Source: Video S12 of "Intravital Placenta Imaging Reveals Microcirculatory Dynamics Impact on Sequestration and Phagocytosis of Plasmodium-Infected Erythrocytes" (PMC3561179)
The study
The authors surgically expose the placenta of living, anaesthetised pregnant mice, still attached to the uterus, and use two-photon microscopy to study maternal blood flow and the behaviour of Plasmodium-infected erythrocytes in the labyrinth, the inner region where maternal and fetal circulations lie close together.

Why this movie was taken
It is part of the work on what becomes of infected erythrocytes that have stopped moving. BALB/c females mated to CFP-expressing males were infected on gestational day 13 with P. berghei ANKA-GFP and imaged on day 18; this placenta was highly infected. Blue: CFP, fetal-derived placental tissue and cells (fetal erythrocytes are CFP-negative). Green: GFP, infected erythrocytes. Maternal blood spaces are unlabelled and dark. Single focal plane, one panel, 1.8 s per frame, about 6 min (clock printed in min). Scale bar 20 µm. In the first frame one white arrow marks a green infected erythrocyte and another a rounded blue cell.

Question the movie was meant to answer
How do the marked infected erythrocyte and the fetal-derived cells near it behave over time?

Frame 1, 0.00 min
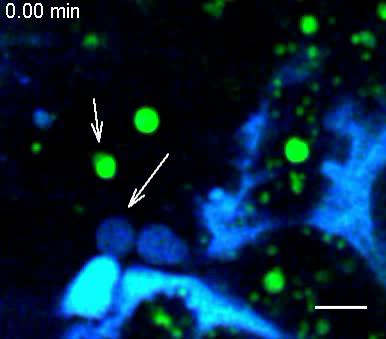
In the labyrinth of the mouse placenta, maternal blood percolates through sinusoids lined by fetal trophoblast rather than maternal endothelium. Nutrients and gases cross this thin barrier to fetal capillaries, so any infected cell that stalls in a sinusoid meets fetal tissue directly. Here paternally inherited CFP marks the fetal-derived cells and GFP marks the parasite, so the movie can ask whether a lodged infected erythrocyte stays put, is carried off, or is engaged by neighbouring fetal cells. In other work, trophoblasts can bind infected erythrocytes and take them up.

At the start, CFP-positive trophoblast probably forms the bright, branching walls around dark spaces. Uninfected maternal blood is unlabelled, but so are fetal erythrocytes, so not every dark area need be maternal. Several large, round, strongly GFP-positive bodies, roughly 8–10 µm across, are probably erythrocytes filled with mature parasites. The many smaller, dimmer GFP spots around the walls could be younger parasites, released parasites or debris, in keeping with heavy infection. The arrowed infected erythrocyte lies in a dark space, not visibly touching CFP-positive tissue in this plane. The arrowed fetal-derived cell is rounded, about 15 µm wide and dimmer than the wall, beside a similar neighbour. One frame cannot show whether any of these cells is arrested, motile or attached.

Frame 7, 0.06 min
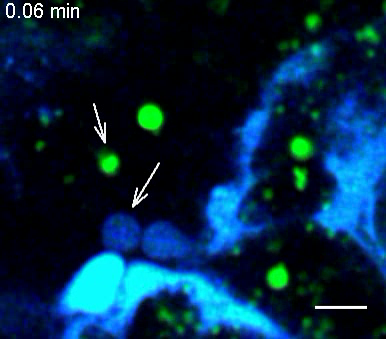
The infected erythrocytes are holding their places in the labyrinth over these 3.6 s rather than being swept along. The arrowed cell, its large GFP-positive neighbour and the infected cells among the trophoblast walls all move about 2 µm in the same direction as the CFP-positive tissue. They keep nearly the same spacing, so the whole placenta is probably being nudged by breathing, pulse or uterine tone. Cells carried by brisk flow would be expected to change neighbours or leave the plane within a frame or two.

The arrowed cell may be tethered to trophoblast above or below this plane, or sit in a pocket of stagnant blood. Unlabelled maternal blood could still be passing around it unseen. The two rounded fetal-derived cells stay beside the strongly CFP-positive tissue, with no clear approach to the parasite. The wall outlines and the apparent sizes of infected cells change together, which fits a small shift in depth better than remodelling or parasite loss.

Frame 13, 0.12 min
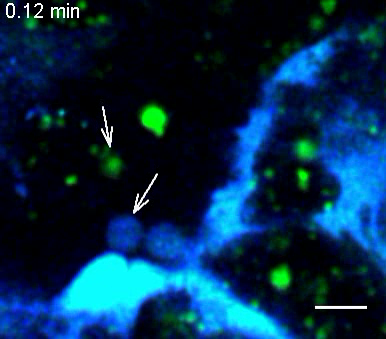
The infected erythrocytes remain lodged while the placenta shifts slightly in depth. The arrowed cell's GFP fades steadily, but lysis or parasite loss is an unlikely cause: an infected cell enclosed by the trophoblast walls dims over the same seconds, and the CFP-positive walls change outline with them. Both infected cells are probably just leaving the focal plane. The large infected neighbour stays bright and shows a small GFP-positive bulge, perhaps a second parasite or fragment lying against it.

A small GFP-positive particle near the arrowed cell also keeps its place, which hints that blood in this pocket is nearly stagnant or that the particle is anchored too.

The new plane shows CFP-positive tissue joining into a continuous wall beside the second rounded fetal-derived cell, so this pair probably rests on or attaches to trophoblast. The arrowed fetal-derived cell still lies about 27 µm from the parasite, centre to centre, with no sign of approach or uptake.

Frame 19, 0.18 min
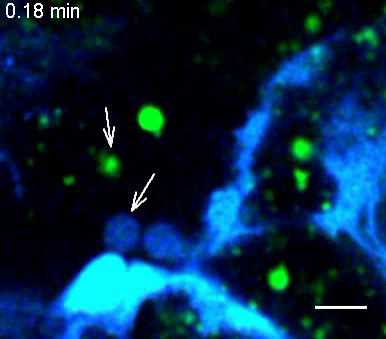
The arrowed infected erythrocyte is still lodged and has kept its parasite. Its GFP dims a little further, then partly recovers, and the infected cell enclosed by the trophoblast walls brightens at the same moment. Paired recovery in two separate cells supports the focal-depth explanation and argues against lysis, since leaked GFP would not return.

The infected cells and the rounded fetal-derived pair shift together by about 1 µm, keeping their spacing, so tissue motion again accounts for the displacement. The arrowed cell now shows a compact bright core within a dimmer rim, possibly the parasite inside its host cell, though a neighbouring fragment could look similar.

The CFP-positive link between the second rounded fetal-derived cell and the wall looks fainter as the plane shifts, so the attachment I suggested earlier is less certain. The arrowed fetal-derived cell remains about 27 µm from the parasite, with no visible extension toward it.

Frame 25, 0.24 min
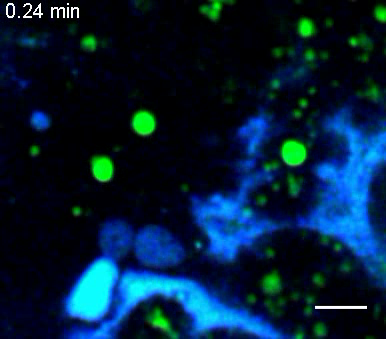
The arrowed infected erythrocyte is still lodged and intact. It again fills a body about 8 × 10 µm with strong GFP, as at the start, so its fading in between was not parasite loss. The infected cell enclosed by trophoblast walls brightens and widens with it, while another in the sinusoid below holds its signal at first and then dims. These opposite changes suggest that the placenta has moved in depth, bringing some cells into focus and others out. The trophoblast outlines have also returned almost to their 0.00 min form, so the tissue has swung out and back in about 13 s. The infected cells and the rounded fetal-derived pair shift about 3 µm together, as expected if the whole tissue moved.

The dark cleft seen at the start again separates the strongly CFP-positive mass into a block touching the arrowed fetal-derived cell and an arched wall, probably distinct trophoblast parts. The second rounded cell is clear of the side wall in this plane, but its link to the wall at 0.12 min lay in a different plane, so attachment there remains possible. A small CFP-positive body in the dark space, present at 0.00 min, also reappears; it could be a fragment or the edge of another rounded cell. The arrowed pair remains about 27 µm apart, with no sign of uptake.

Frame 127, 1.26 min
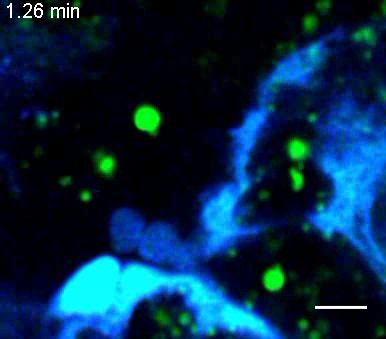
Both large infected erythrocytes have stayed lodged for about another minute, still roughly 24 µm apart. Such stable spacing supports sustained arrest, by adhesion or in stagnant blood. The arrowed cell shows only a compact GFP core, but the infected cell enclosed by trophoblast has also shrunk in view while the one in the sinusoid below has brightened. The two dimmed cells have dimmed and recovered together in every cycle so far, about once every 14 s, so depth motion explains this better than parasite loss. That slow rhythm could be uterine tone, or faster breathing undersampled at 1.8 s per frame.

The view is at a middle phase of that cycle: the continuous arched wall of trophoblast around the enclosed infected cell was already there between 0.09 and 0.18 min and is not new growth.

The rounded fetal-derived cell has begun to move. In planes matched by the surrounding trophoblast, it creeps steadily sideways and away from the strongly CFP-positive block, by about 3–4 µm over the minute, so different slicing alone does not account for it. Its leading edge has come only about 2 µm nearer the parasite. The second cell again tapers into the trophoblast junction, supporting attachment there. The arrowed pair is now about 25–26 µm apart, without engulfment.

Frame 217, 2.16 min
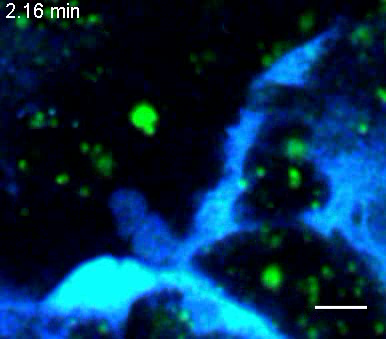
The rounded fetal-derived pair keeps changing position relative to trophoblast and parasite, now faster than its earlier creep. Over 54 s the arrowed cell moves about 7 µm further from the strongly CFP-positive block toward the arrowed infected erythrocyte, narrowing their centre-to-centre distance from about 26 to 19–20 µm. Most of the advance comes in one step: in similar planes its leading edge gains about 3.5 µm between 1.62 and 1.80 min and only 1–2 µm in the next 20 s. The cell has also moved by 1.95 min, when infected cells and wall outlines match the 1.26 min plane, so the displacement is real rather than a different slice of the same shape.

The second cell still merges with the trophoblast junction while its partner swings outward, so the pair probably pivots on an attached base. Active protrusion could produce this, as could a tethered structure pushed by blood or tissue strain; the sudden step fits a push or release at least as well as steady crawling. Directed attraction is unproven.

Both large infected erythrocytes remain lodged. The arrowed one is dim now but was bright at 1.95 min, so it has kept its parasite. A dark gap still separates it from the fetal-derived cell, without contact or uptake.

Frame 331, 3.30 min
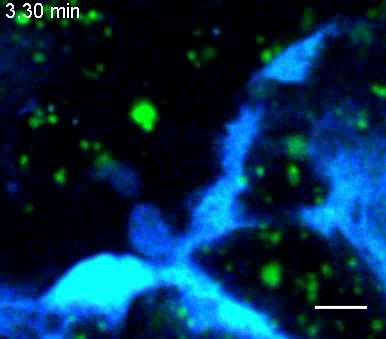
The arrowed fetal-derived cell has reached the arrowed infected erythrocyte, and most of the journey was one fast jump. In similar planes its leading edge advances about 6 µm between 2.40 and 2.52 min, when the dim CFP-positive body already meets the GFP signal. It then edges on slowly: centre-to-centre distance falls from about 20 µm at 2.16 min to about 12 at 2.52 and 10 now, and it lies partly alongside the parasite. The erythrocyte keeps its spacing from its large infected neighbour, and the trophoblast around them matches between 2.16 min and now, so the fetal-derived cell did the moving. In one plane this suggests contact but could also be overlap in depth.

During the jump the cell draws out from its partner, with only a narrow neck between them around 2.55–2.64 min, and a dark gap now separates them. The second cell stays at the trophoblast junction. Pivoting of a rigid pair no longer explains the movement, but a stretched tether outside the plane is possible. About 6 µm in 7 s is far too fast for crawling trophoblast; a loosened cell or flexible lobe pushed by blood or recoiling is more likely, with a fetal leukocyte as an alternative.

The parasite's GFP still rises and falls with that of other infected cells, so neither uptake nor destruction is shown.

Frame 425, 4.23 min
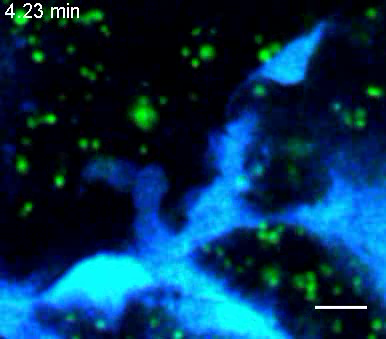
The fetal-derived tissue now bridges the trophoblast junction to the arrowed infected erythrocyte. The second rounded cell, a knob at the junction at 3.30 min, becomes a bent column about 30 µm long whose tip meets its partner, which lies across the parasite's position. The column emerges between about 4.05 and 4.14 min, and the same change shows in planes matching those before it, so depth motion of the whole placenta does not explain it.

Its tip gains more than 10 µm within about 5 s, too fast for ordinary actin-driven protrusion. More likely a flexible, anchored process swung up into this plane, pushed by maternal blood or recoiling. My earlier argument against a shared base is therefore weaker: both "cells" may be lobes of one trophoblast process.

Both infected erythrocytes stay lodged about 24 µm apart. The arrowed parasite's GFP is strongest where the CFP body is faintest, so they may be partly stacked in depth; close contact is plausible, uptake unproven.

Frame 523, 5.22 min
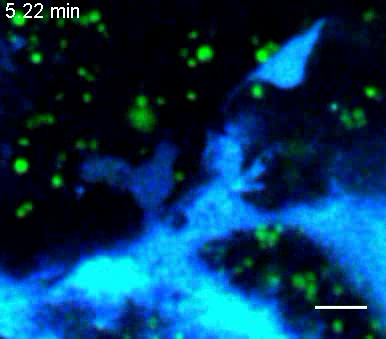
The fetal-derived tissue has held its position over the arrowed infected erythrocyte for about another minute while changing shape elsewhere. By 4.98 min, in a plane closely matching 4.23 min, the column beside the parasite had gained an arm of about 7 µm, pointing away from the trophoblast junction. The dim CFP-positive tissue now forms a Y on a narrow stalk: one lobe lies across the parasite and the other projects into the sinusoid. The lobe over the parasite has barely advanced, so it may be adhering there or simply resting against it. A branch fits a passive swing of one rigid process less well than a soft, deforming lobe or cell, though part of it could have rotated into view.

The large infected neighbour remains lodged. Only a faint GFP haze remains at the arrowed parasite, but the neighbour has also dimmed with the depth shift, so digestion or uptake is not shown. The finger-like trophoblast projections into the enclosed space appear with that same shift and are probably existing folds.

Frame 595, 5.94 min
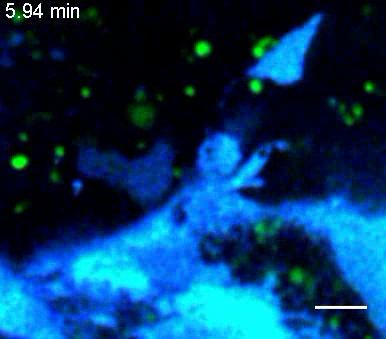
The fetal-derived tissue remains over the arrowed infected erythrocyte's position at the end of the movie, and its two-lobed shape hardly changes in 43 s. This suggests a pause after the earlier fast movements. Its narrow stalk to trophoblast is replaced by a dark gap at 5.70 and 5.94 min but returns at about 5.76 min, so the tissue has not detached. The roughly 14 s rise and fall of the placenta is probably carrying the stalk out of focus. The trophoblast fingers lengthen and shorten with the same rhythm, which supports existing folds over new protrusions.

The large infected neighbour stays lodged, brightening and dimming with this cycle. The arrowed parasite is only a faint haze within the overlying lobe, but so is the infected cell enclosed by trophoblast, more than 70 µm away and untouched by this tissue. The two have dimmed together, cycle by cycle, through the whole movie, and the arrowed one is no fainter than the distant one predicts. The neighbour probably outlasts them because it sits at a different depth. Slow drift of the plane on top of the rhythm therefore explains the fading without any loss of GFP or uptake. Close association is well supported; phagocytosis is possible, but this fading is not evidence for it.

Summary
In the mouse labyrinth, maternal blood bathes fetal trophoblast directly, so stalled infected erythrocytes can meet fetal cells. The arrowed erythrocyte and its large infected neighbour stayed about 24 µm apart through 4.23 min, which fits adhesion or stagnant blood. The neighbour remained in place to the end.

The arrowed fetal-derived cell began about 27 µm from the parasite. It crept 3–4 µm by 1.26 min, was about 20 µm away by 1.8–2.16 min, and met the GFP signal after a fast jump at 2.40–2.52 min. Between 4.05 and 4.14 min a bent CFP-positive column rose from the trophoblast junction to join it, suggesting that the two rounded "cells" are lobes of one process. By 4.98 min it was forked, and it changed little afterwards, while the parasite's GFP fell to a haze.

The placenta cycled in depth about every 14 s and also drifted slowly. Because the cycle repeatedly brought back the same trophoblast outlines, the process can be compared in matching planes: the approach, the column and the fork all appear there, so they are real movements. The fading of the parasite is not.

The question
Partly answered. The marked infected erythrocyte stays lodged while fetal-derived tissue moves to lie against or over it (0.00, 1.26, 2.16, 2.52, 3.30 and 4.23 min). Neither depth cycling nor drift explains the approach. Contact is likely but could be overlap in depth: from about 3.3 min the parasite is brightest when the CFP over it is faintest, so the two are centred at different depths.

Uptake is not shown. The arrowed parasite's GFP fell in step with that of the enclosed infected cell more than 70 µm away throughout, so drift of the plane accounts for the final haze. Engulfment remains possible: trophoblasts take up infected erythrocytes in this mouse model (PMC4077027). But in another movie of this study (S9) an infected erythrocyte overlaps a fetal cell for about 80 s and then seems to escape, so overlap alone does not mean capture.

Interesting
1. A GFP-positive cluster stays 2–3 µm from the trophoblast wall from about 2 min to the end, moving with it. It came into view as the plane drifted. It may be adherent infected cells or parasites held at the surface. The association is clear; its cause is not. Perfusing a plasma tracer and blocking candidate trophoblast receptors would separate adhesion from stasis.

2. The process near the parasite moves in bursts: about 6 µm in 7 s at 2.40–2.52 min, and about 15 µm in 4 s when the column appears. That is too fast for ordinary actin-driven protrusion and suggests a soft, anchored lobe pushed by blood or recoiling, though swinging up into the plane could add to the apparent speed. It is dimmer in CFP than neighbouring trophoblast. I am moderately confident that it joins trophoblast; a fetal leukocyte is less likely. Fast z-stacks with membrane, trophoblast and macrophage markers, with actin inhibition and a flow tracer, would test identity and driving force.

3. The roughly 14 s rhythm may reflect uterine or placental muscle tone, which could squeeze sinusoids and press cells together. MRI of late-gestation mice finds phasic placental motion at 8–25 mHz, or 40–125 s (PMC11216620), but could not have resolved 14 s. Breathing near 1.3 Hz in anaesthetised mice could be aliased here. Faster imaging with respiratory gating and a uterine relaxant would test this.

